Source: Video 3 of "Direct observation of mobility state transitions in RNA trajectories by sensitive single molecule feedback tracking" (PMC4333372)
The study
The authors build a light sheet microscope that reads a particle's depth from its astigmatic image and moves the sample stage in real time to keep that particle near focus. They use it on RNA particles in living Chironomus tentans salivary gland cell nuclei, in explanted glands.

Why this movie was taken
It tests tracking in living tissue with one dye per probe. Red: microinjected oligonucleotide against BR2.1 mRNA, carrying a single Atto647N dye (video caption: Atto647). Green: co-injected NTF2-Alexa546, which marks the nucleoplasm and rims the nuclear envelope, and is excluded from polytene chromosomes and nucleoli. Single overlay panel, field 30.7 µm wide; the bar at right is labelled z [µm] and presumably shows the focal position, so the green reference can change with depth. The small square is not explained; it probably marks the tracking position. Caption: trajectory of 3.6 s, 62.5 Hz, displayed at 20 Hz. The printed counter (11062 to 14078) has no unit; probably ms.

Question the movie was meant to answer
Can a particle carrying one dye be followed in 3D in the nucleus, and how does it move?

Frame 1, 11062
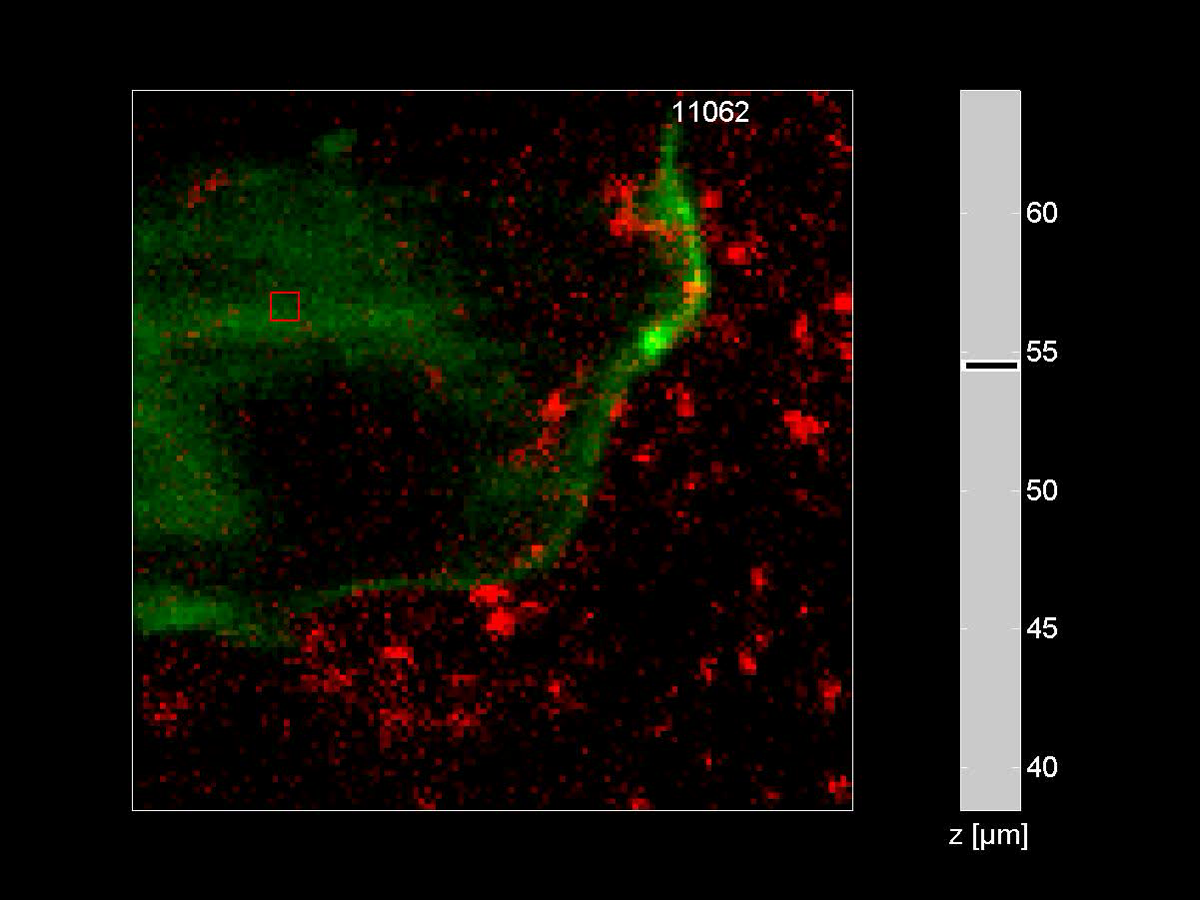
This is a salivary gland nucleus of Chironomus, where giant polytene chromosomes transcribe secretory-protein genes at Balbiani rings. From other work, BR2 transcripts are roughly 35-40 kb and are packaged during transcription into large mRNPs about 50 nm across. These are released into the nucleoplasm, wander to the envelope and leave through nuclear pores. The oligonucleotide labels BR2.1 mRNA by base-pairing. NTF2, which imports RanGDP, binds pore proteins, so it fills the nucleoplasm and lines the envelope. The experiment asks whether one mRNP, marked by very few dyes, can be followed in depth as it moves between chromosomes.

At the start, NTF2 outlines a folded envelope, with a brighter patch that may be a fold or a dense cluster of pores. Nucleoplasm forms broad channels around NTF2-poor territories, which are probably chromosome or nucleolus. The tracking square lies in one such channel, many micrometres from the envelope, with focus near 54.5 µm; no particle stands out inside it yet. Most strong probe spots lie outside the envelope, in the cytoplasm, with a few along or just inside it. They could be exported mRNA, but trapped or aggregated oligonucleotide or autofluorescence would look the same, and one frame cannot show whether any are moving.

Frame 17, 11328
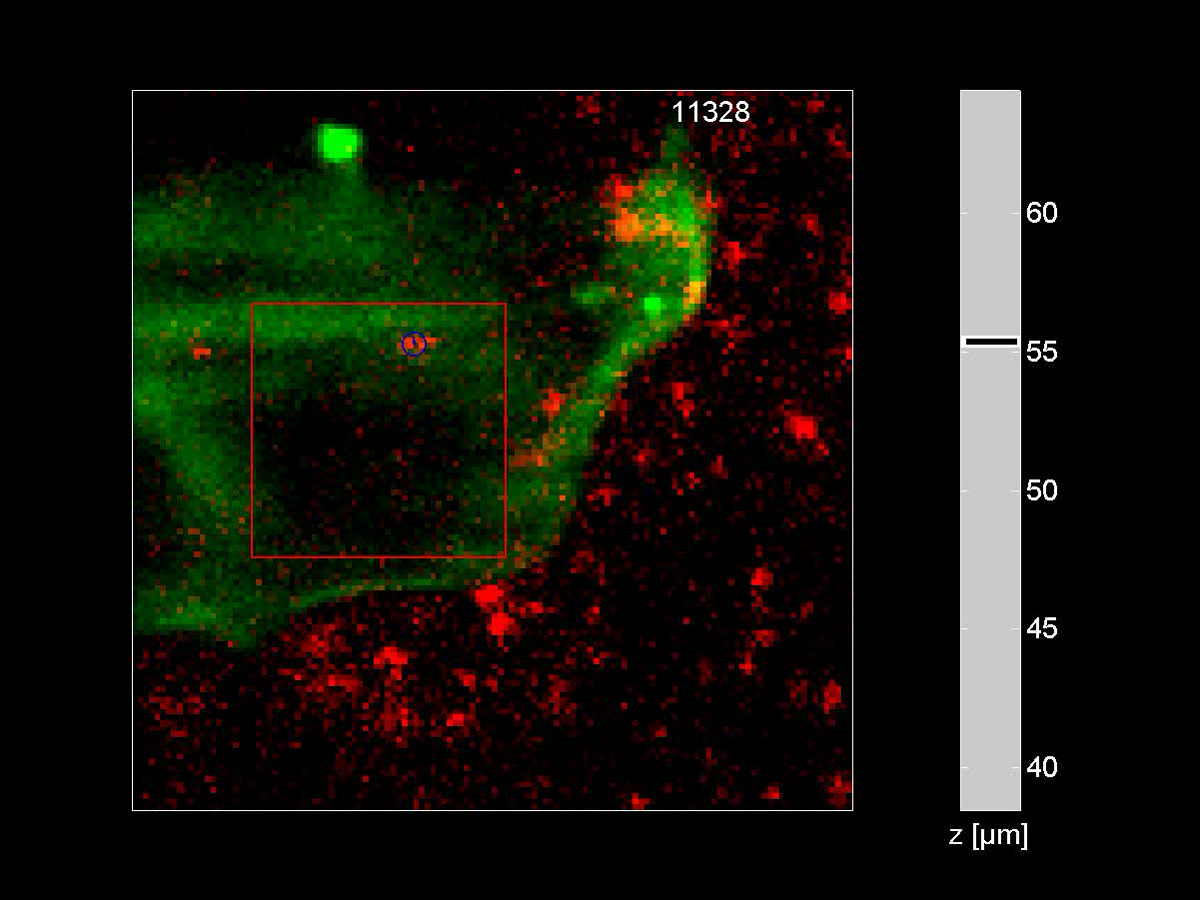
A single probe-labelled particle now seems to have been picked out in the nucleoplasm, probably one BR2.1 mRNP. A circle marks a compact spot in the NTF2-filled channel, beside the NTF2-poor territory and several micrometres from the envelope. A faint signal was already near this place up to about 0.1 s earlier, so the particle may be lingering there, but two marked positions about 0.3 µm apart cannot show how it moves. Free probe would blur rather than form such a spot: a free oligonucleotide diffuses at about 130 µm²/s in buffer, against roughly 0.1-2 µm²/s for Balbiani ring mRNPs in these nuclei (PMC2909143).

An earlier attempt failed. A wide square opened at 11125, then a small one closed on a weak speck inside the NTF2-poor territory at 11156 and had lost it by the next image. A wide square now surrounds the marked particle, so the wide square is probably a search window and the small one a tracking attempt.

Several strong cytoplasmic spots held their places for the whole interval (about 0.27 s if the counter is in ms), which favours bound or trapped probe over freely diffusing mRNPs. The broader envelope band and brighter NTF2 body beside the nucleoplasm appeared as focus rose to about 55.3 µm, so they probably reflect a new depth in the folded nucleus, not NTF2 redistribution.

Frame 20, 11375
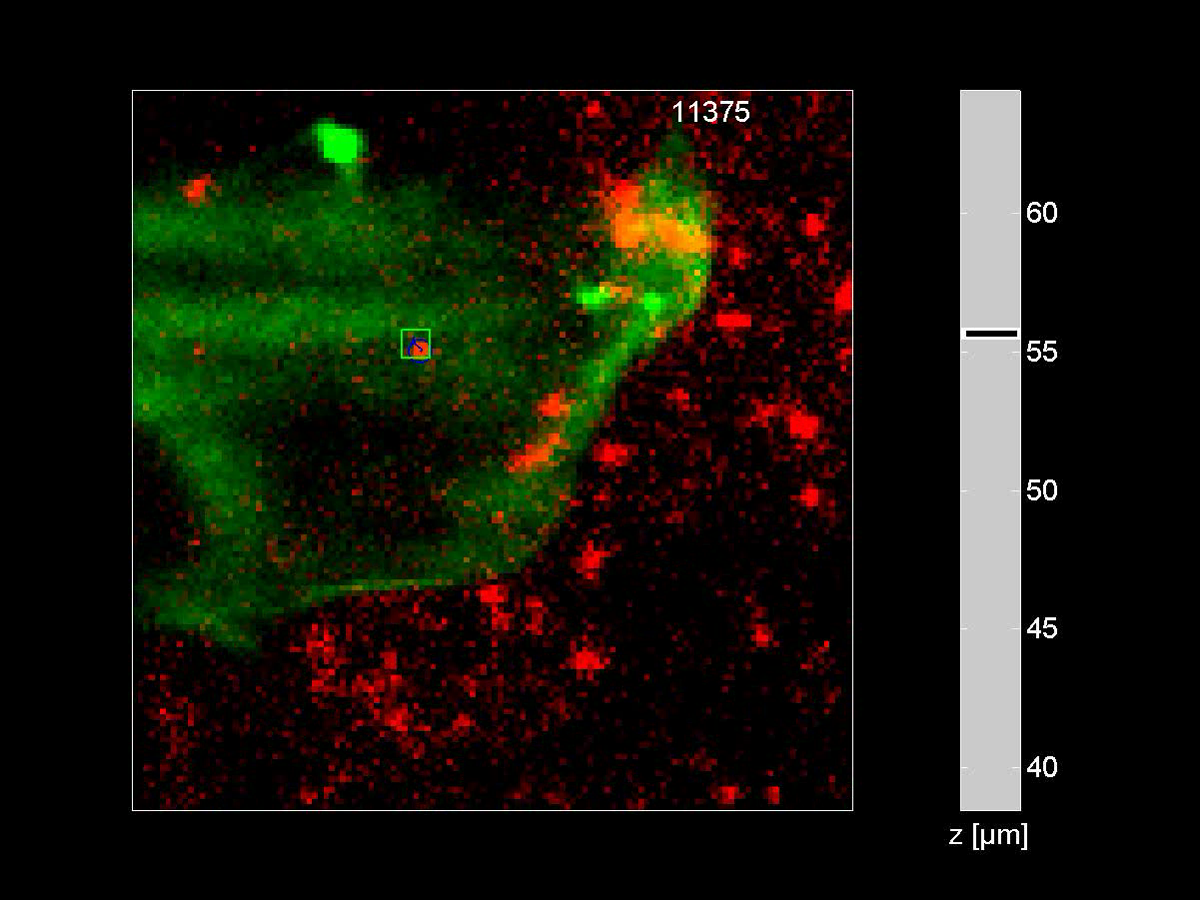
The particle now appears to be held by the feedback loop. It stays in the NTF2-filled channel beside the NTF2-poor territory, as a compact spot that shifts about 0.4 µm sideways over some 47 ms, most of it in the first step. (The counter advances 15-16 per image, as milliseconds would at 62.5 Hz.) The wide square has given way to a small one around it, which supports my reading of a search window. Focus rose about 0.5 µm and then dropped back slightly, presumably correcting for the particle's depth.

An mRNP diffusing at 1 µm²/s would typically move about 0.4 µm in this time, so the particle shows no sign of hindrance. That rate lies between the two main mobility fractions reported for Balbiani ring mRNPs, 2.0 and 0.5 µm²/s (PMC2909143). Two or three positions, with single-dye localization error, cannot exclude brief contacts with nuclear structures.

At the inner face of the envelope, probe-labelled spots keep their places, one growing stronger, as do the signals in the envelope fold and an NTF2 body nearby. These changes follow the refocusing, so they more likely reflect depth than mRNA arriving at the pores.

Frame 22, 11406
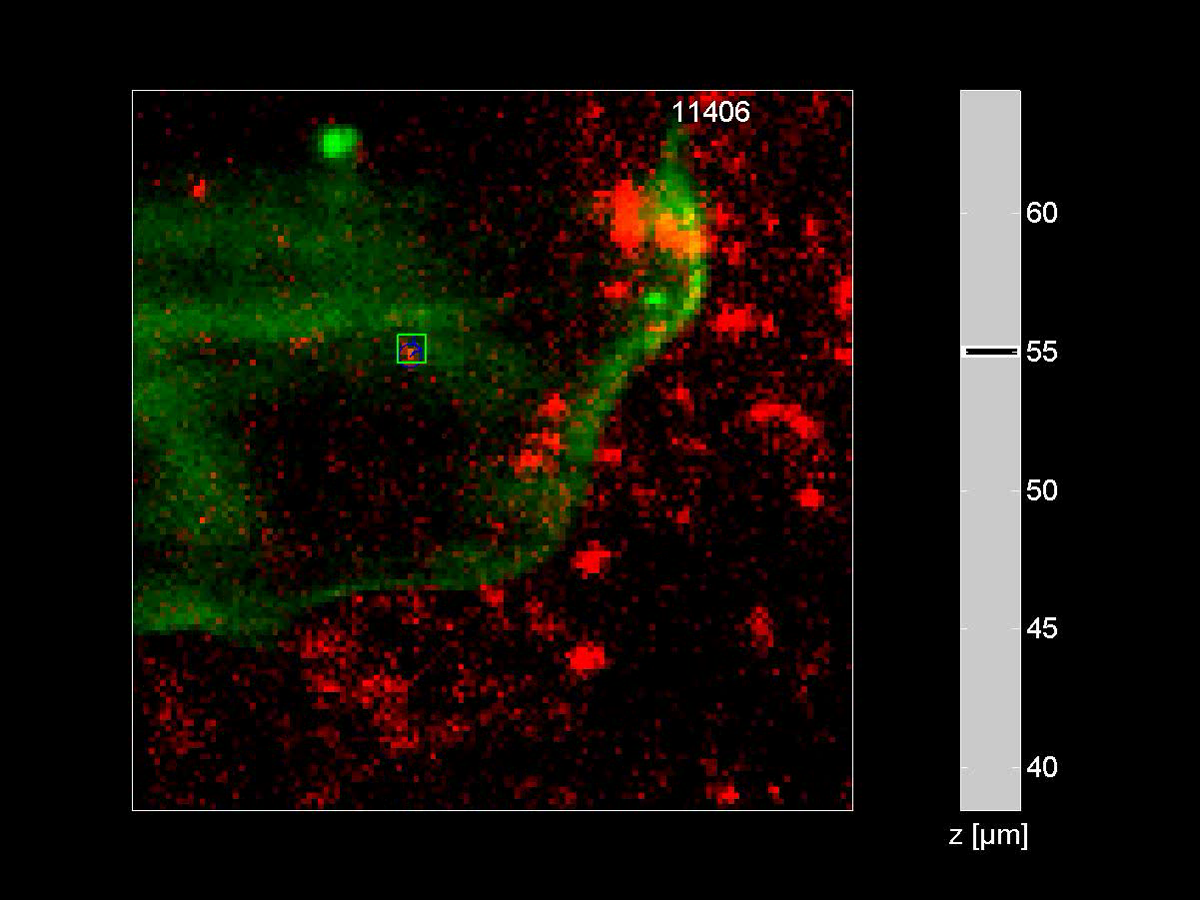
The tracked particle, probably a BR2.1 mRNP, is still wandering locally in the nucleoplasm beside the NTF2-poor territory. It moves roughly 0.4-0.5 µm sideways in about 31 ms, a little more than the 0.35 µm typical of free diffusion near 1 µm²/s and well within chance. Focus falls from about 55.6 to 55.0 µm, mostly in the second step, so the particle may have moved down too, but a delayed or overshooting correction could contribute. Its weaker spot could reflect residual defocus or few detected photons.

At this lower depth, one of two NTF2-rich bodies near the envelope disappears and the adjoining nucleoplasm dims. The probe patch now appears as two parts, one outside the NTF2-rich band. Such rapid, widespread changes with refocusing fit a new section through the folded envelope. Probe clusters inside the envelope largely keep their positions, suggesting held material rather than mRNPs visibly being exported.

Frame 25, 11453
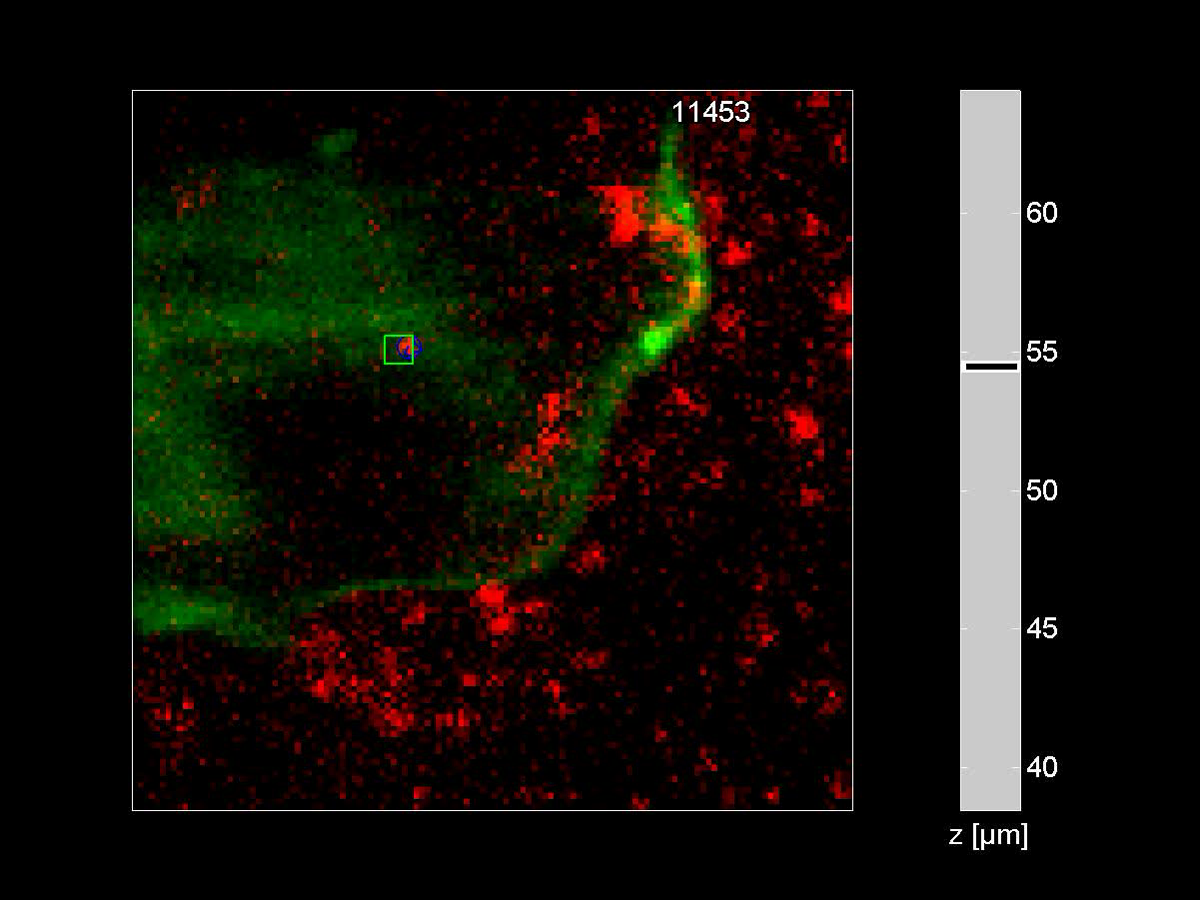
The tracked particle, probably a BR2.1 mRNP, remains in the nucleoplasm beside the NTF2-poor territory and has probably gone deeper. Focus falls from about 55.0 to 54.45 µm, yet the particle remains a compact spot with a stronger centre, which suggests that the weak spot earlier reflected defocus or few photons. Sideways it steps about 0.2 µm and then 0.3-0.4 µm in another direction, ending some 0.35 µm farther into the channel, as expected for a random walk with no drift toward the envelope. The whole descent, over 1 µm in under 0.1 s, is large for 1 µm²/s, so the stage was probably partly catching up. The square now sits about 0.4 µm from the circled spot, so these short steps give no reliable diffusion coefficient.

NTF2 again shows a bright patch on a thin envelope, and the picture repeats the opening one, at the same indicated focus, down to its fine grain. It is therefore probably a stored reference stack shown according to focus: it maps the folded nucleus in depth but cannot report NTF2 moving now. The probe signal is live and seems to trail the indicator, brightening an image or two after focus rose and only now weakening. Probe clusters inside the envelope and in the cytoplasm brighten or fade largely in place, so their dimming is not evidence of export.

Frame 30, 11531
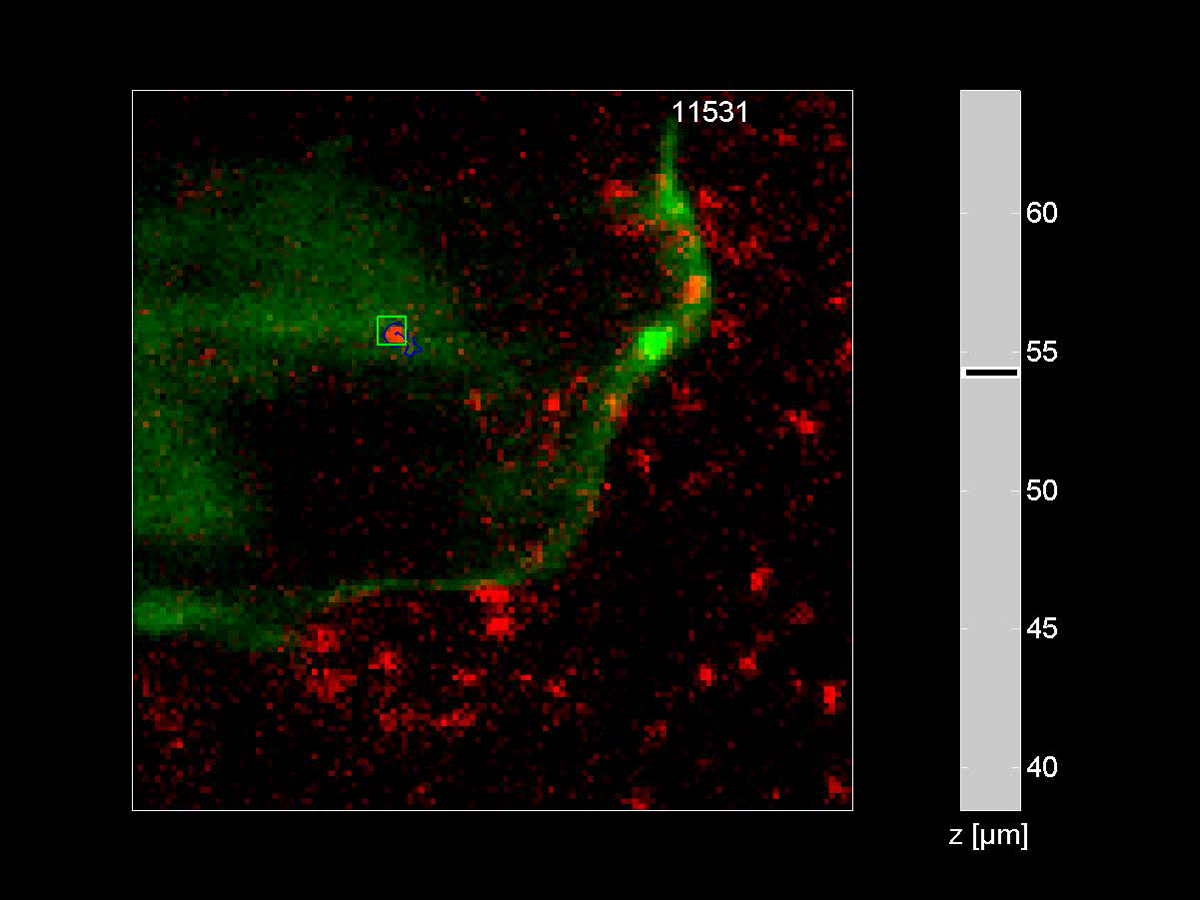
The tracked particle, probably a BR2.1 mRNP, has moved off the edge of the NTF2-poor territory into the denser nucleoplasm of the channel. It travels about 0.7 µm sideways in 78 ms. Most of this comes in the first 30 ms, followed by smaller shifts. Free diffusion near 1 µm²/s typically gives about 0.6 µm, so no motor is needed, and the slower phase is too short to show binding. The path leads away from the envelope, so nothing suggests export. Focus falls only about 0.2 µm and the spot is strong and compact, so feedback now appears to hold its depth well.

The probe cluster inside the envelope fades early, while indicated focus barely changes. Because the live probe image trails the indicator by about two images, this is probably the delayed effect of the preceding drop in focus. Bleaching may contribute, though other spots brighten. The unchanged NTF2 pattern cannot help to decide, since it is looked up from the indicated focus. A probe spot within the envelope stays in place, at a pore or simply trapped.

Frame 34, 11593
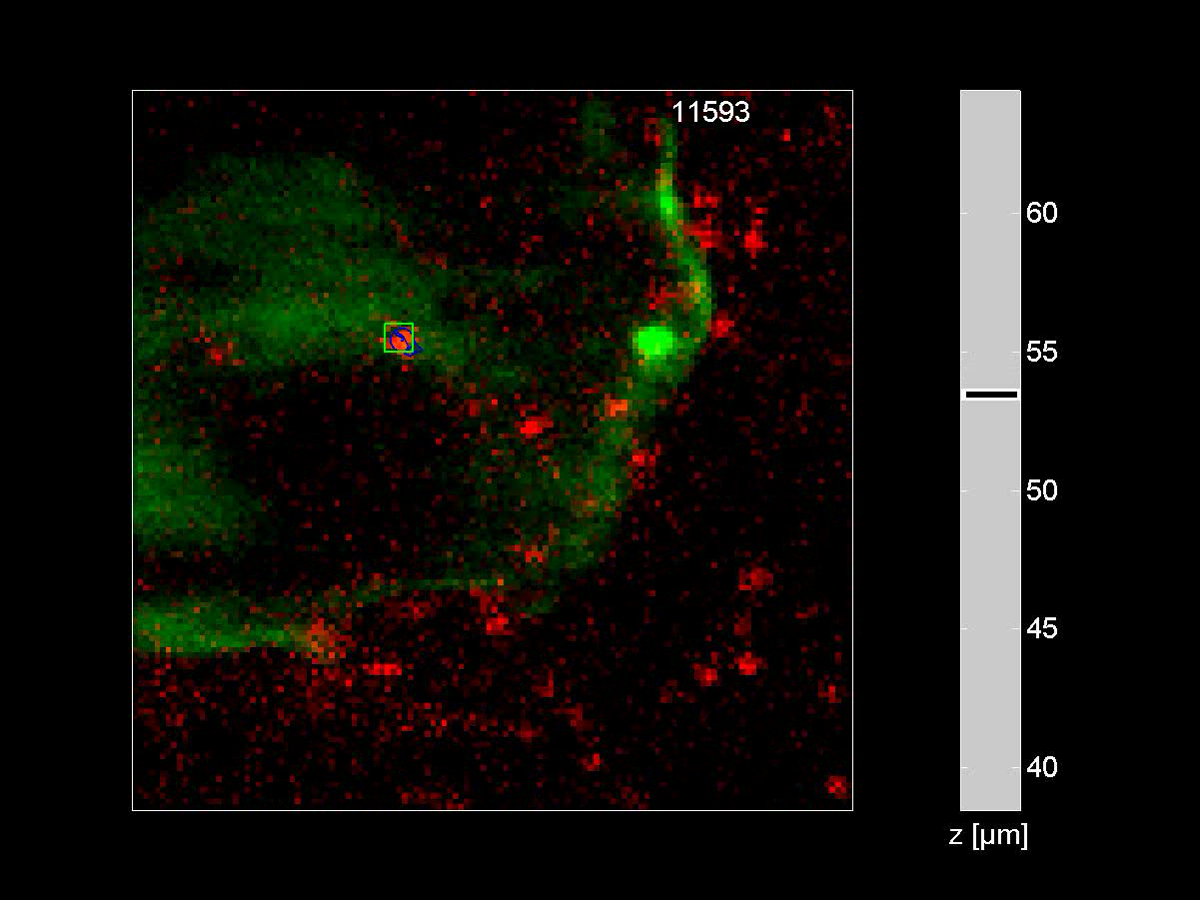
The tracked particle, probably a BR2.1 mRNP, is now moving mainly in depth. Focus falls from about 54.3 to 53.45 µm, mostly in the first step, while the particle shifts about 0.3 µm sideways, partly retracing its path to the channel's lower edge, and then stays nearly put. Its spot remains compact, so it has probably descended too. At 1 µm²/s, motion along one axis is typically 0.35 µm in 62 ms (if the counter is in ms); 0.85 µm is large but possible by chance, or partly stage lag. My claim that feedback was holding depth well was premature.

The deeper section cuts a broader, hazier NTF2 band, probably an obliquely sloping envelope, and the NTF2-rich body widens in place, as a fold continuing in depth would. Inside the envelope, one probe spot appears early and persists, but others fade late with focus steady; bleaching or mRNPs leaving the section remain possible. No spot visibly crosses the envelope.

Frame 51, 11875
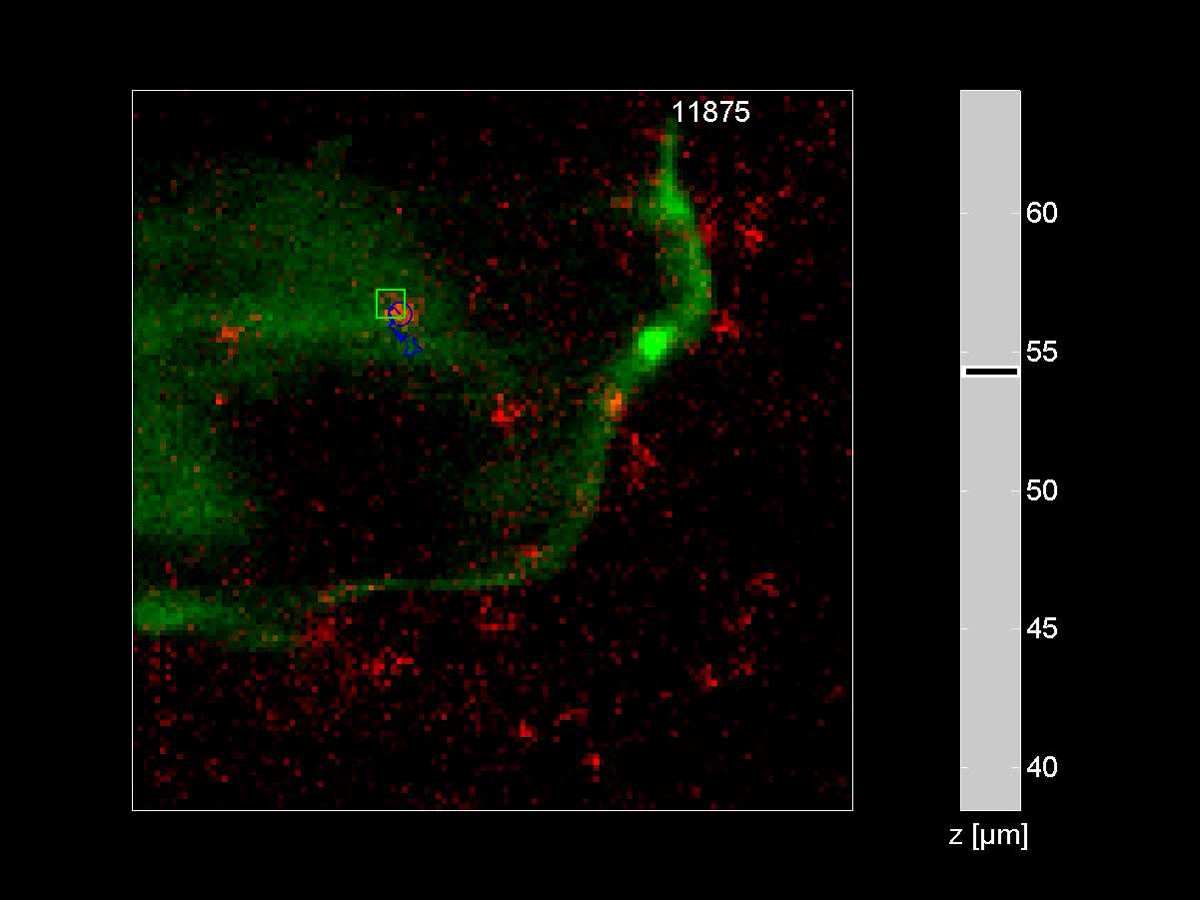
The tracked particle, probably a BR2.1 mRNP, lingers at the channel's lower edge and then moves off. For roughly 170 ms it stays within about 0.5 µm of one place sideways, most positions within 0.3 µm, where free diffusion at 1 µm²/s would typically carry it 0.8 µm. It then travels about 0.9 µm into the NTF2-filled channel in some 110 ms. This hints at a brief hold followed by release, but one such run could be chance.

Focus swings repeatedly between about 53.2 and 54.3 µm, even while the particle stays near one place sideways. Feedback overshoot or noisy depth readings from one dye may therefore explain part of the descent I attributed to the particle. Its spot ends dimmer at the centre and diffuse, probably partly out of focus.

A probe spot on the envelope persists throughout this refocusing, consistent with pore docking or trapping. Just inside, a cluster lies about 1 µm farther from the envelope, having moved or been replaced. It brightens again, so its earlier fading was not simply bleaching.

